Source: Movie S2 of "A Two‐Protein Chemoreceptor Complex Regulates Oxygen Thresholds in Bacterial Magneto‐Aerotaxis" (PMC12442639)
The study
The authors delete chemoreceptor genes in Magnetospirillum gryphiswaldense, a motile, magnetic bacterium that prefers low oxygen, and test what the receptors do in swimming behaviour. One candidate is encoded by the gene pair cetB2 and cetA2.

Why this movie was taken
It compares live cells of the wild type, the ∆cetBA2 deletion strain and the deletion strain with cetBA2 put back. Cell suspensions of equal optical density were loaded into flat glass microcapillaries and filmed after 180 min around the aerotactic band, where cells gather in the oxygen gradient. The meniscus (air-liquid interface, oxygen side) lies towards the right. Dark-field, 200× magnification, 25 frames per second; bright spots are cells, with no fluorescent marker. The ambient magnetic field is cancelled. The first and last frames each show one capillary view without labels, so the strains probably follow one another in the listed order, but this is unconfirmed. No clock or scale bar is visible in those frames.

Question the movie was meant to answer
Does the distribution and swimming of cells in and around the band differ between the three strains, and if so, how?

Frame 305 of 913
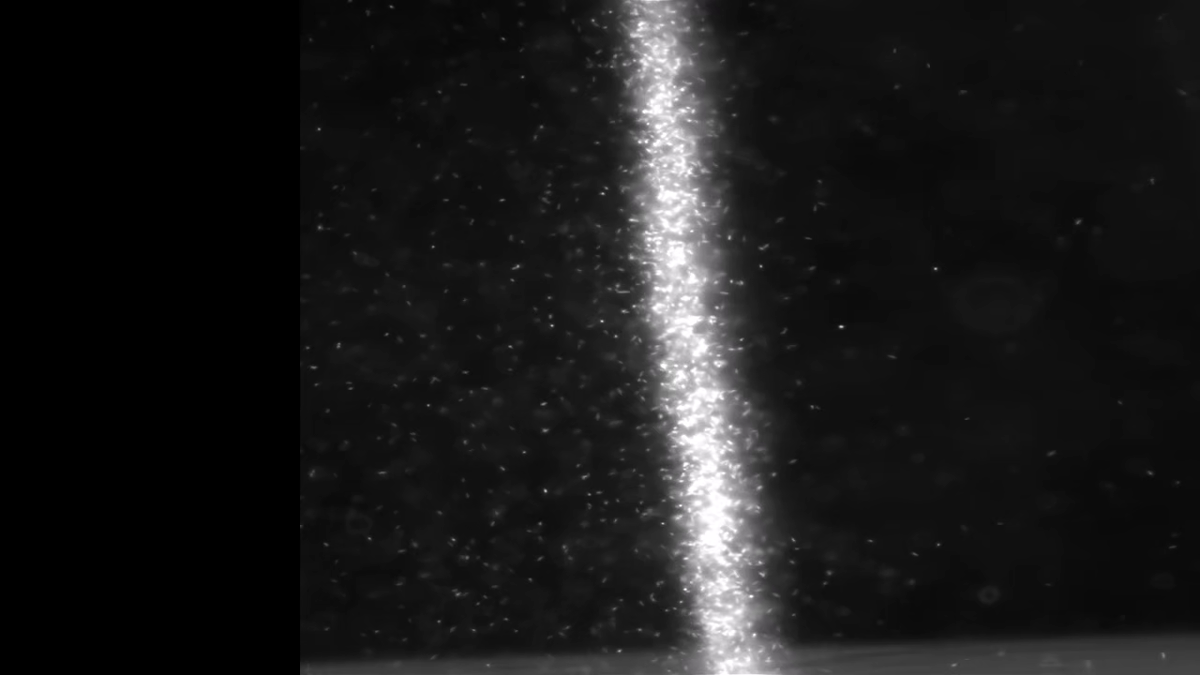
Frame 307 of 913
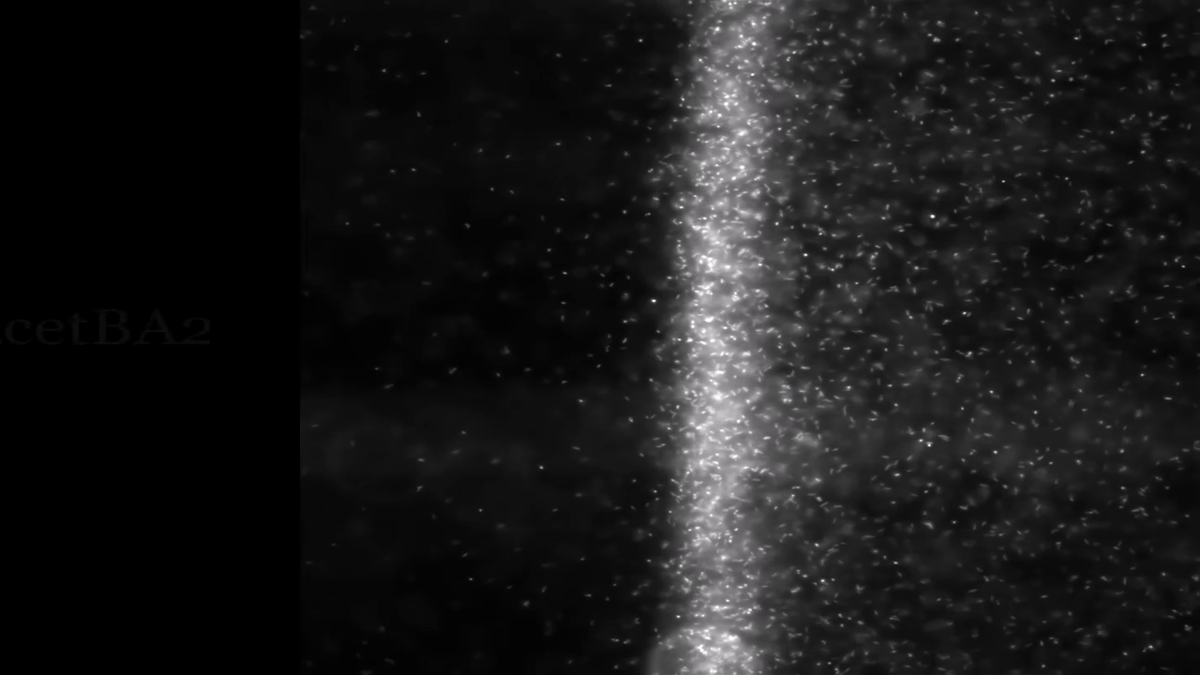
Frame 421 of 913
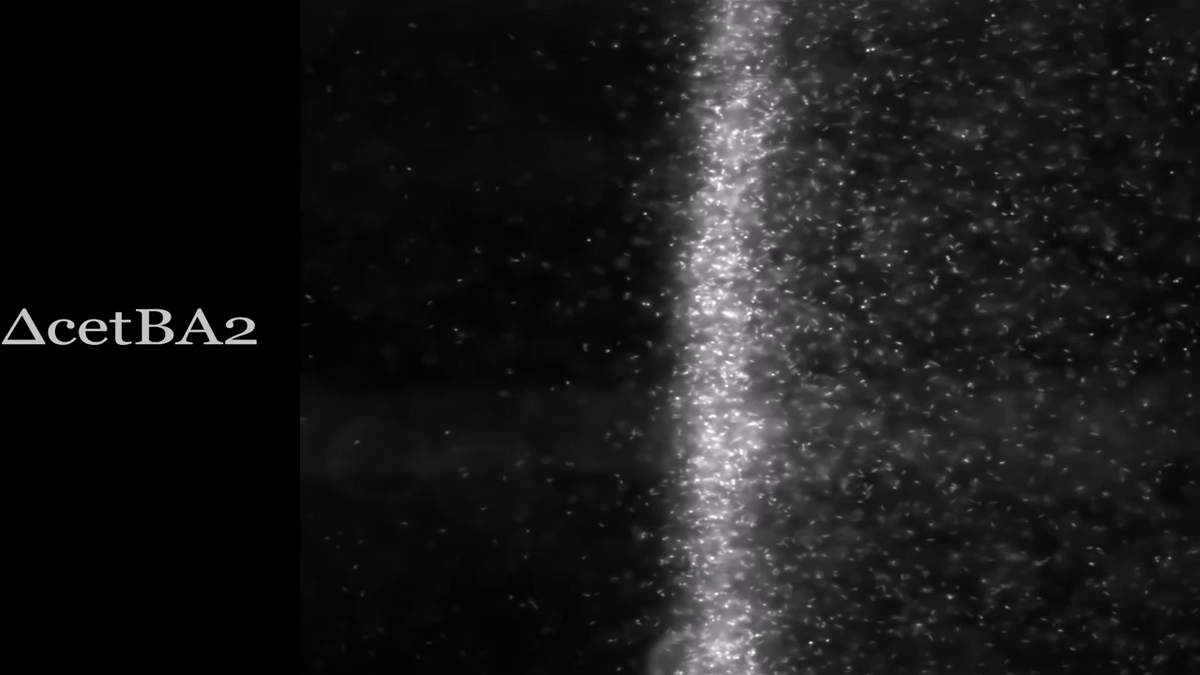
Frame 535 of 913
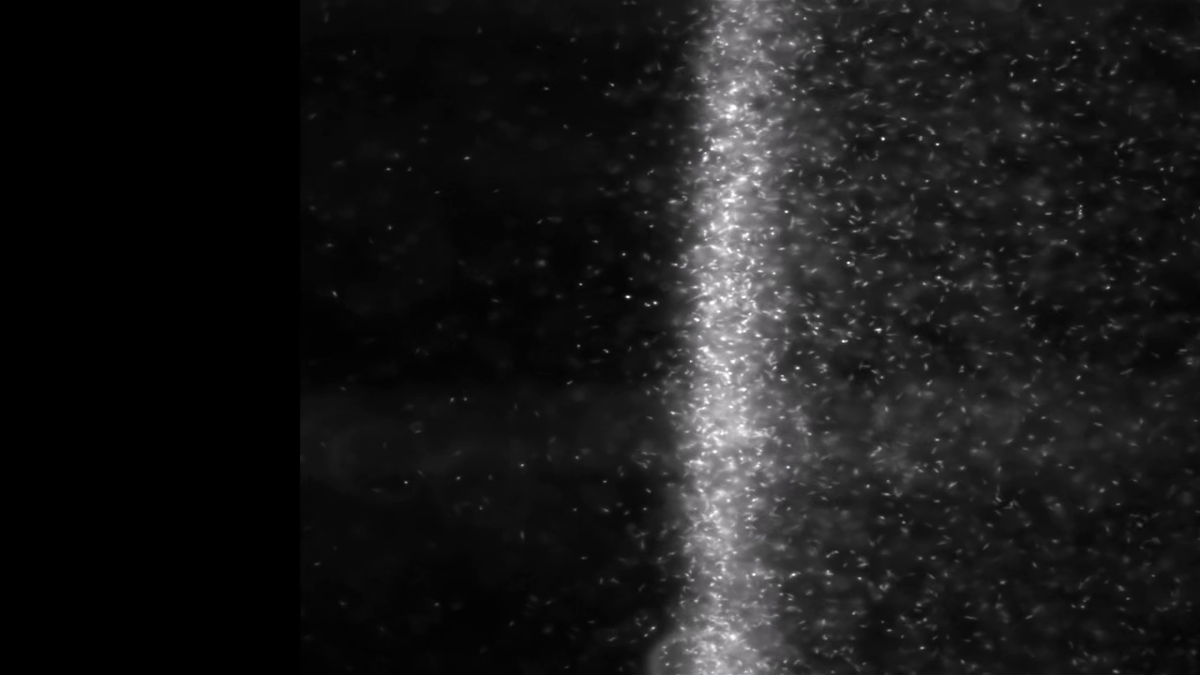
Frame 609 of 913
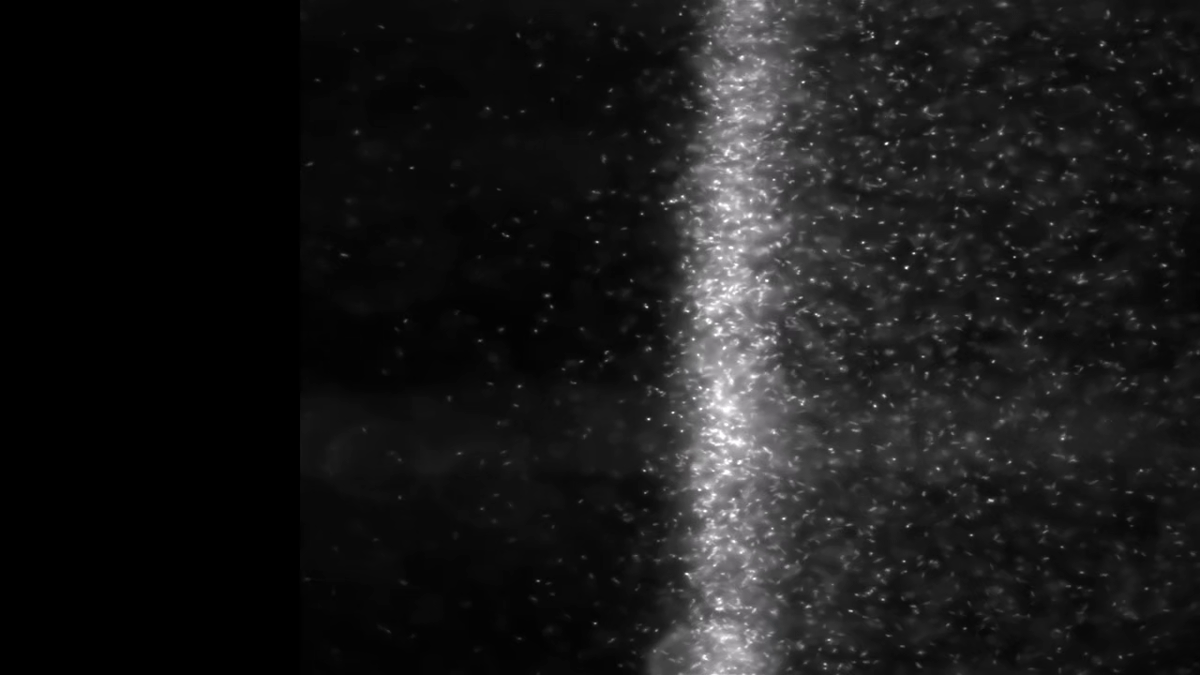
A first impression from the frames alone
Losing CetBA2 flips the side to which cells stray, and restoring it flips it back. Seen: wild-type and restored cells are scattered mainly on the low-oxygen side and leave the meniscus side nearly empty. ∆cetBA2 cells fill the meniscus side (my notes estimate roughly ten times the wild-type number) and thin out on the low-oxygen side (about half). Simple loss of oxygen sensing should spread cells to both sides, so the sign change is the unusual part. Inference: CetBA2 supplies a repellent-type signal at higher oxygen or redox potential that normally outweighs an oxygen-attractant input from other receptors; removing it leaves the attractant input dominant. A higher preferred oxygen level, or a different gradient caused by altered respiration, would also fit.

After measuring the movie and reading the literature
Cells lacking an oxygen-avoidance receptor crowd the airward side
In one filmed capillary per strain, bacteria without the CetBA2 receptor pair stray to the oxygen-rich side of their band instead of the oxygen-poor side, and putting the genes back restores the normal pattern, as the paper's own replicate figures already largely show.

Magnetospirillum gathers in a narrow band where oxygen is scarce but not absent. The question is where cells go when they leave it.

What could not be tested comes first. The movie has one capillary per strain, the only other movie is wild type, and I found no oxygen profile for the mutant. Cause is therefore inferred throughout.

In this movie wild-type cells stray almost only to the low-oxygen side. Counting spots against distance from the straightened band gives a meniscus/low-oxygen ratio of 0.18; ∆cetBA2 gives 5.5 and the complemented strain 0.08. With equal windows the values are 0.20, 6.75 and 0.09, and the air side is denser in 13 of 13 mutant frames and 0 of 13 in each other strain. The mutant has about 16 times the wild-type density on the air side and half on the low-oxygen side. Thresholds, time quarters, band thirds, spot brightness and recovery of added spots do not change this. Raw brightness alone shows little wild-type bias, so that part rests on counts and temporal variation.

A mirrored clip fails, because the mutant is nearly three times denser on both mirrored sides and the replicate profiles point the same way. Trailing of a moving band fails, because stragglers would lie on the opposite side.

The best explanation, at about 70%, is that CetBA2 provides an oxygen- or redox-repellent signal that sets the upper limit. Altered respiration is the main rival; in a model for another species, consumption changes do not give a band both nearer and wider. The first reader's step, that an attractant input becomes dominant, is untested.

The result belongs to the source paper. It names an oxygen repellent response, distortion towards higher oxygen, and rescue with reference to this movie. Figure 4A plots the raised airward tail and its rescue in six capillaries per strain, though its wild-type tails look nearly symmetrical. Figure S14Ciii plots the whole crossing, in a magnetic field. Track numbers in Table S2 invert too: 937/1271 for wild type and 2911/848 for the mutant. Only a numerical side ratio is added here.

One gap remains. The paper finds equal mean reversal rates on both sides and in the strains tracked, which sits badly with a simple repellent picture. My split by heading gave 1.14 (0.99-1.33) on the mutant's air side and only 19 wild-type events for comparison, so it does not support a heading effect. Manual tracking by heading with an oxygen sensor would settle both points.

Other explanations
1. Altered respiration changes the gradient (about 15%; could coexist). Test needed: oxygen microsensor or optode in mutant capillaries; cannot be run here. For: published models make band position depend on consumption. Against: in the A. brasilense model more consumption gives a nearer but narrower band and less gives a farther, wider one; the mutant is nearer and wider. That is another species and local sensitivity only.
2. Whole set-point shift, both thresholds (about 10%). For: nearer band. Against: a pure shift moves the band without obvious reason for the strays to swap sides (inference). If only the upper threshold moves, this is the best explanation.
3. Cells not yet gathered, or trailing a moving band (about 3%). For: the paper says a positionally stable band is delayed without cetBA2, and the mutant band still moves about 12 µm/min between 90 and 180 min (my reading of Fig. S12B). Against: trailing cells would lie on the low-oxygen side; no net drift on the mutant air side; the tail is absent early and grows with time in the image series (by eye).
4. Impaired motility traps cells at high oxygen (about 1%). For: mutant speed near the band is lower (19.1 vs 25.1 µm/s on the air side). Against: normal speed in diluted suspension.
5. Mirror-flipped clip, focus, illumination, dirt, detector bias (together about 1%). For a mirror: opposite tilt, and 5.5 is close to 1/0.18. Against: mutant is nearly three times denser on both mirrored sides, and replicate profiles point the same way; controls in checks.

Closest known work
Nearest: PMC12442639 (source, opened): same strains, same result, same interpretation. What is left as new is only the numerical side ratio in one capillary per strain.
PMC6406031 (opened at passages): A. brasilense ∆aer band forms farther from the meniscus and is complemented; opposite direction, and band position rather than side of strays.
PMC6525433 (opened at passages): band model with upper and lower oxygen switch points; no receptor mutant inversion.
PMC4077765 (opened at passages): M. gryphiswaldense bands; a model with random swimming in the anoxic zone gives an asymmetric band with high anoxic background, resembling the WT bias; no receptor mutant.
PMC13154873 (word search only): swimming polarity; no CetBA2 passage returned.
PMC13059710 and PMC6062612 (not opened, abstract openings only): repellent or inverted receptor signalling in E. coli; different assay.
HemAT in Halobacterium as an aerophobic receptor: known only through the source paper's Discussion.

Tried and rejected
Rejected as sole causes: mirrored clip, focus or illumination, debris, splices, window choice, detector threshold or crowding, trailing of a moving band. Heading-split reversal rates: no conclusion; the automatic detector reads about 0.2-0.6 per s where the paper's manual count is about 0.9 per s. The complemented air-side ratio of 4.6 rests on 3 and 1 events and is ignored. Absolute speeds were not used: no scale bar, and the repeating frame-difference rhythm suggests the file was resampled (inference), so per-second values from this movie are approximate.

